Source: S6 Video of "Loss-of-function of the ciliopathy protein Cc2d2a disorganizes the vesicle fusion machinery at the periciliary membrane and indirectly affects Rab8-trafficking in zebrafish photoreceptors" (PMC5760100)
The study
The authors use zebrafish larval photoreceptors to study Rab8, a small GTPase linked to vesicle traffic towards the cilium, and the ciliary transition zone protein Cc2d2a. They film tagged Rab proteins in the eyes of living, anaesthetised larvae, in wild type and in cc2d2a mutants.

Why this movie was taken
It is the wild-type recording for one Rab8 paralog, Rab8ba, in rods; companion movies show Rab8a in rods and cones. A 5-day-old larva expresses mCherry-Rab8ba from the rhodopsin promoter, in rods. Grey is the mCherry signal. Single panel, single focal plane, spinning disk microscope, 60x objective; the picture has been rotated, leaving black corners. Labels mark outer segments (OS, top), inner segments (IS) and synapse (S, bottom). Taken at 1 frame per second, shown at 15 frames per second. Methods give 10 min recordings, but this file has 450 frames, so the exact span is unsure. No printed clock or scale bar.

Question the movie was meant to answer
Where in rods is the tagged Rab8ba signal, and does it move over time, and if so how?

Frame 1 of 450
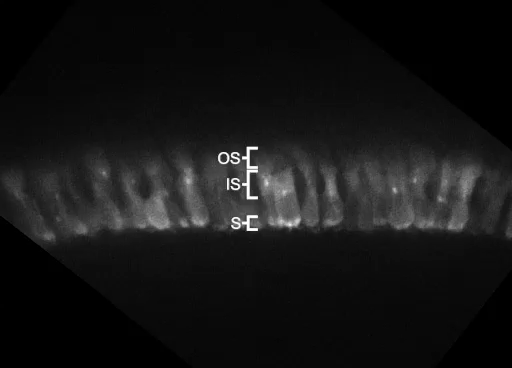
These are rods in the retina of a living 5-day-old larva, each a polarised cell running from outer segment to synapse. The outer segment is a modified cilium packed with opsin-bearing membrane but unable to make protein, so the inner segment must synthesise its cargo and send it on vesicles to the cilium base, where the transition zone, which contains Cc2d2a, controls entry. In other ciliated cells, Rab8 cycles between a GDP-bound form, held soluble in cytosol, and a GTP-bound form on membranes, where it promotes vesicle delivery and fusion. The experiment asks where Rab8ba sits in normal rods and whether its carriers travel.

At the start, mCherry-Rab8ba appears to be split between two pools. A diffuse haze fills the cell bodies, probably soluble protein increased by transgene expression, while one or a few compact puncta stand out in several rods, probably Rab8ba concentrated on vesicles or a larger endomembrane compartment. Most puncta lie in inner segments, but near the right end of the row one sits at the edge of a nucleus. Rab8ba is also enriched at many synaptic terminals, suggesting a role or reservoir there. The outer-segment level carries only a dimmer haze, part of it probably out-of-focus light, with no puncta. Brightness differs between rods, through unequal expression or depth in the focal plane. One frame cannot show whether the puncta move.

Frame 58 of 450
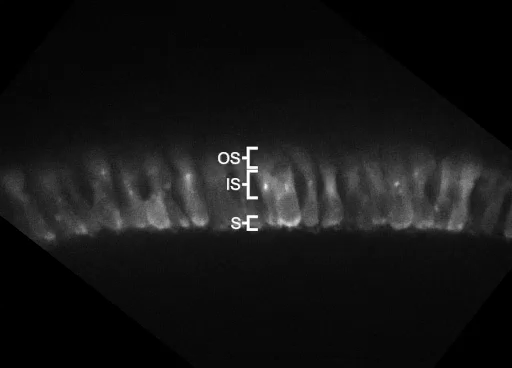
The rods shuffle their Rab8ba puncta along the cell axis, in steps well short of the cell's length. Near the right end of the row, a punctum that started at the outer-segment-facing edge of its nucleus slides along the nucleus toward the synapse and dims, covering about a sixth of the distance from inner-segment top to synapse in a minute. In a rod well left of the labels, a punctum drops toward the nucleus by about frame 22, climbs back by 46 and drops again by 57. Right of centre, another edges toward the outer segment, with a brief reversal. The retina itself stays almost still and these shifts run in opposite directions, so each cell is moving its own compartments, probably on microtubules.

In the bright rod beside the IS label, a blurred patch dims, appears as two neighbouring spots, then sharpens into one compact punctum. Rab8ba membranes may be clustering or fusing there, though a single focal plane cannot exclude a compartment moving into focus. A faint spot also becomes visible in an adjacent inner segment.

The diffuse pool and synaptic enrichment persist. No punctum is seen travelling the length of a rod or entering an outer segment, but carriers too small to resolve could be missed.

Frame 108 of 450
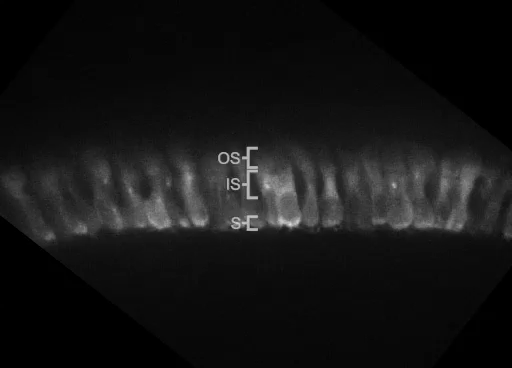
The rods now send some Rab8ba puncta well away from their starting level, both toward the synapse and toward the outer segment. Near the right end of the row, the punctum beside the nucleus continues down to about frame 80, turns back by 97, then drops quickly toward the synapse and is lost by about 108. In the rod well left of the labels, a punctum jumps toward the outer segment between about frames 80 and 88, then creeps back. In a rod farther left still, one drifts steadily toward the nucleus through the interval. Fast steps with reversals suggest opposing microtubule motors, probably dynein toward the cilium base and kinesin toward the synapse, though no motor is labelled.

In the bright rod beside the IS label, the punctum smears, returns as a smaller spot nearer the nucleus, brightens, then blurs again. The faint spot in its neighbour becomes compact within about 8 s, then fades by frame 83. Right of centre, one punctum stays compact, arguing against a focus shift of the whole retina. Repeated blurring fits reversible clustering or small movements in depth at least as well as fusion.

Synaptic enrichment persists, and the dimmer ovals below the inner segments are probably nuclei, with less tagged protein than cytoplasm.

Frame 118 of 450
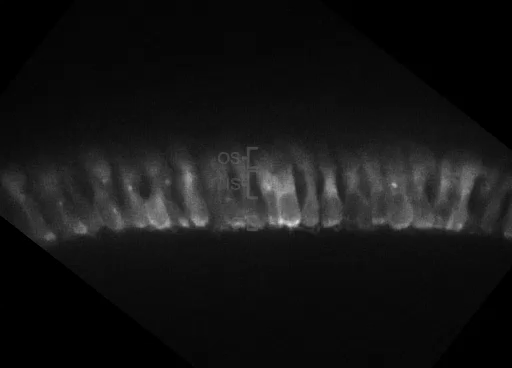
The rods hold their overall Rab8ba distribution over these 10 s or so, while one compartment makes a quick turn along its cell. In the rod well left of the labels, the punctum dips toward the synapse by about frame 111 and is back toward the outer segment by 118. Such a fast reversal suggests opposing motors acting on one compartment, though none is labelled. In the bright rod beside the IS label, the punctum spreads into a patch, is compact again within a few seconds, then looks elongated, all in the same part of the inner segment. The punctum farther right stays compact and nearly stationary, so movement differs from cell to cell and is not imposed by the tissue.

In the slim rod next to the bright one, a faint speck is briefly visible, too weak to call a carrier.

Rab8ba stays concentrated at the synaptic terminals. Those now visible beside the S label are probably uncovered by its fading rather than newly filled, so they are not evidence of delivery.

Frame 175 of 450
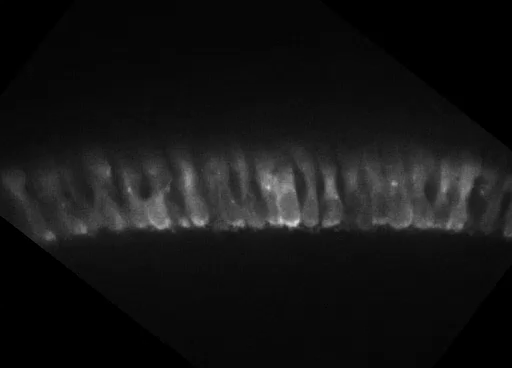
Several rods now move Rab8ba specks between the nuclear level and the inner segment, with frequent reversals. In the dim rod next to the bright one, a speck near the synapse at frame 120 climbs past the nucleus and into the inner segment by about 162, more than half the distance from synapse to inner-segment top, then drops back partway within 6 s. In its dim neighbour farther left, a speck beside the nucleus jumps up into the inner segment at about 143 to 150, returns by 165 and then stays put. Near the right end of the row, a faint spot runs from near the synapse at 155 into the inner-segment haze by about 160, covering two fifths of that distance in 5 s. In the rod well left of the labels, the punctum again rises and falls. Speed, direction along the cell and reversal all suggest microtubule motors.

Not every compartment travels. In the bright rod, the punctum blurs and sharpens but stays at one level, and the one right of centre is nearly stationary. Near the right edge, a spot clear from about 152 shifts toward its nucleus and fades after 163.

Synaptic enrichment is steady, and no speck is resolved entering an outer segment.

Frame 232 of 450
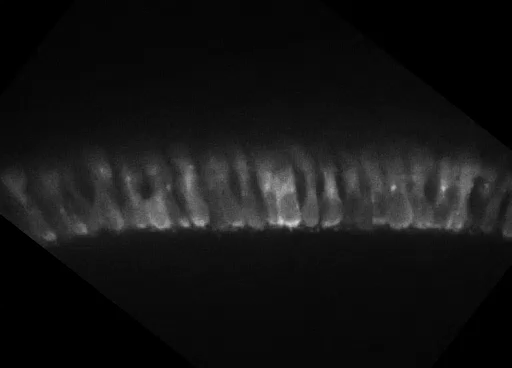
Rods carry Rab8ba compartments on round trips between the nuclear level and the inner segment, each on its own schedule. Near the right end of the row, a punctum leaves the inner segment after about frame 192, reaches the side of the nucleus at 213 as a streak, turns, and is back near its starting level by about 226, brighter and compact. The return covers about a quarter of the distance from synapse to inner-segment top in some 12 s, then stops abruptly, as if the compartment were caught there. A small speck nearer the synapse from 203 stays where it is, in a neighbouring rod, so it is not part of this track.

In the left of the two dim rods, the nuclear-level speck sits still until about 213, then runs up into the inner segment by 232. In the dim rod next to the bright one, the speck goes up by 198, down by 213, up again by 225 and down by 234. Such switching favours opposing microtubule motors over one-way delivery.

Meanwhile, the long-lived punctum right of centre settles slightly toward the synapse, and the bright rod's punctum is compact until 194, then blurs. Synaptic enrichment persists, with no visible entry into outer segments.

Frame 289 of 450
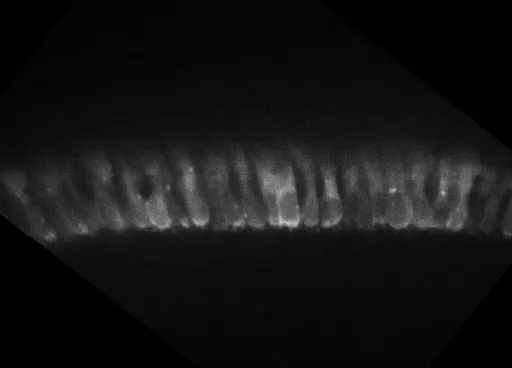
In at least three rods, Rab8ba compartments now move toward the synapse, while others stay parked. In the rod well left of the labels, the punctum leaves its inner-segment level after about frame 250 and slides along the cell edge to the nuclear region by 289, roughly two fifths of the distance from inner-segment top to synapse. In the left of the two dim rods, the speck that had reached the inner segment comes down past the nucleus by 289, with a short reversal near 257. In the dim rod next to the bright one, the speck follows a similar halting path and ends just above the terminal. Kinesin-type motors could drive this direction, but the rods contain no motor label.

Near the right end of the row, the punctum that came back from the nuclear level stays in the inner segment and edges slightly toward the synapse. Its long-lived neighbour settles a little and elongates; the surrounding cells do not shift with them.

Left of centre, a rod holds a compact Rab8ba punctum high in the inner segment from about frame 235 through 289. This could be a compartment held near the cilium base, but no ciliary marker confirms it. Synaptic enrichment persists, without visible transport into outer segments.

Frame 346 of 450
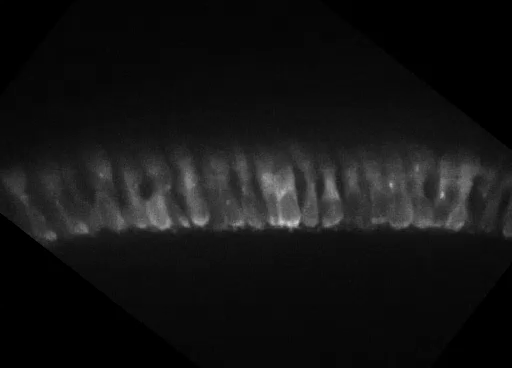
One rod brings a Rab8ba speck to its synapse and then sends it back. In the dim rod next to the bright one, the speck slides into the bright terminal by about frame 312, stays at that level for some 15 s, reappears above it by 330 and climbs past the nucleus into the inner segment by 337, about half the distance from synapse to inner-segment top in 10 s. It visits the terminal without staying, which looks more like patrolling or recycling than one-way delivery. In the left dim rod, the speck waits beside the nucleus until about 325, then edges up. In the rod well left of the labels, a punctum at the nuclear level around 296 probably returns to the inner segment by 311, fainter.

The long-lived punctum right of centre elongates along the cell axis, lifts toward the outer segment by frame 317, then slips partway back. Near the right end of the row, its neighbour drops toward the synapse by 327, then creeps up. A fainter punctum in a rod between them steps toward the outer segment at about 305 and stays there.

Left of centre, the high punctum steps up at about 303 and again after 333, dimming near the boundary with the outer segment. Without a ciliary marker, entry cannot be claimed.

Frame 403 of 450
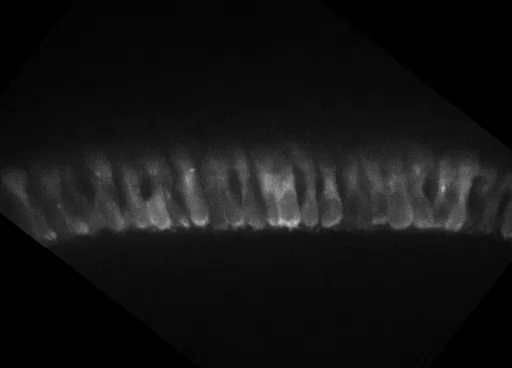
The rods both remodel and relocate their Rab8ba compartments. The long-lived punctum right of centre stretches along the cell axis by frame 355, resolves into two or more spots in a line by 375 to 384, and spreads into a faint, loose cluster by 393 to 403. Motors may be pulling a tubule or vesicle cluster apart along microtubules, but the plane cannot exclude its turning or slipping in depth. Loss of Rab8ba from the membrane is another possibility.

Left of centre, the high punctum is sharp again at 350, drops toward the nucleus by about 367, where it lies at the rod's flank, then climbs back to the top of the inner segment by 398. It is therefore mobile, not fixed at the cilium base.

In the dim rod next to the bright one, the speck that had visited the synapse continues to the top of the inner segment by about 360, lingers there for some 25 s, and heads back toward the nucleus by 403. In its left neighbour, a nuclear-level speck jumps up at 366 to 372 and then reverses. Near the right end of the row, the punctum dips toward the synapse around 375 and steps back by 384.

Synaptic enrichment persists, with no visible entry into outer segments.

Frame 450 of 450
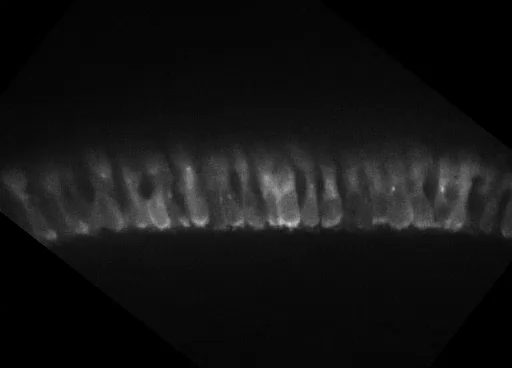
The rods end the recording still shuttling Rab8ba compartments along their length. In the dim rod next to the bright one, the speck runs from the inner segment to just above the synapse by about frame 423, turns, and is back in the inner segment by 443, about half the distance from inner-segment top to synapse each way. In its left neighbour, a speck creeps toward the terminal until 439, then jumps back up within 8 s. Near the right end of the row, the punctum dips toward the synapse by 427 and returns by about 438. These unsynchronised turns fit opposing motors acting in each cell.

The long-lived punctum right of centre condenses from its loose cluster: a patch at frame 419 becomes compact by 427 and is bright at 450, close to its usual site. Permanent break-up or lasting loss of Rab8ba from the membrane is therefore unlikely; reversible clustering or a return into the plane fits better. The high punctum left of centre steps down at about 412, then up again by 433.

Across the movie, Rab8ba occupies cytosol, puncta and synaptic terminals. Its puncta move back and forth between the synaptic level and the top of the inner segment, without resolved delivery to outer segments.

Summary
Rods make proteins in the inner segment and send membrane cargo to the base of the outer segment, a modified cilium. Rab8 proteins help vesicles dock and fuse in other ciliated cells. Here, mCherry-Rab8ba occupies three pools throughout: a diffuse, probably cytosolic pool, a few puncta per rod, and enriched synaptic terminals. Times assume one frame per second.

In at least eight rods, puncta shuffle back and forth along the cell axis, on independent schedules, while the retina stays almost still. Some trips are long. In the dim rod next to the bright one, a speck rises from near the synapse into the inner segment (120–162 s), turns several times, enters the terminal (about 312 s), climbs to the top of the inner segment (328–360 s), and makes another round trip (385–443 s). Near the right end of the row, a punctum goes down to the nucleus and back (192–226 s). A punctum well left of the labels runs to the nuclear level (250–295 s). Other compartments barely travel: one right of centre stretches and loosens (355–403 s), then is compact again near its usual site (427–450 s). Microtubule motors probably drive the long runs, while movement through the focal plane may explain some blurring. The overall distribution hardly changes.

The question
The movie answers most of it. Location is clear: Rab8ba is diffuse in the cell body, concentrated in puncta from inner segment to nuclear level, and enriched at synapses, with only a dimmer, puncta-free haze over most of the outer-segment level (frames 1, 108, 232, 346 and 450). It moves: puncta shuttle in both directions along the cell axis, with pauses and reversals, mostly over part of the cell but in one rod over most of the distance between synapse and top of the inner segment. The fastest runs cover about half that distance in 10 s or less. The best evidence is frames 120–162, 192–232, 250–295, 312–360 and 385–443. This fits earlier reports that Rab8 puncta in zebrafish photoreceptors move toward outer segment and synapse (PMC3555742). Rab8a puncta in the companion rod movie shuffle similarly, whereas Rab3aa sits mainly at synapses. No punctum was resolved entering an outer segment. A single plane, without ciliary, membrane or microtubule markers, cannot establish carrier identity, motor use or cargo delivery.

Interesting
1. One Rab8ba speck shuttles repeatedly between terminal and inner-segment top without visibly being consumed. It could be a recycling carrier pulled by opposing motors, with dynein moving it toward the basal body; dynein 1 is known to move post-Golgi vesicles that way (PMC4617706). I am confident in the back-and-forth track, less so that it is one object throughout. Filming with labelled rhodopsin and blocking dynein or kinesin would test this.

2. Rab8ba is enriched at synaptic terminals, yet the one clear visitor leaves again (about 312–330 s). Endogenous Rab8a is also concentrated at zebrafish photoreceptor synapses (PMC4617701), so enrichment need not be an overexpression effect, although more cytoplasm or membrane there could contribute. Photobleaching terminals and comparing with untagged mCherry would show whether the pool is bound.

3. Some compartments stay near one site while others travel: the long-lived punctum loosens and recondenses in place, and the high punctum left of centre lingers near the boundary with the outer segment (235–347 s) before moving down and back. The first could be a Golgi-derived or endosomal compartment; the second may pause near the cilium base, but I have low confidence in that site. Fast volumetric imaging with Golgi, endosome and basal-body markers would test both.

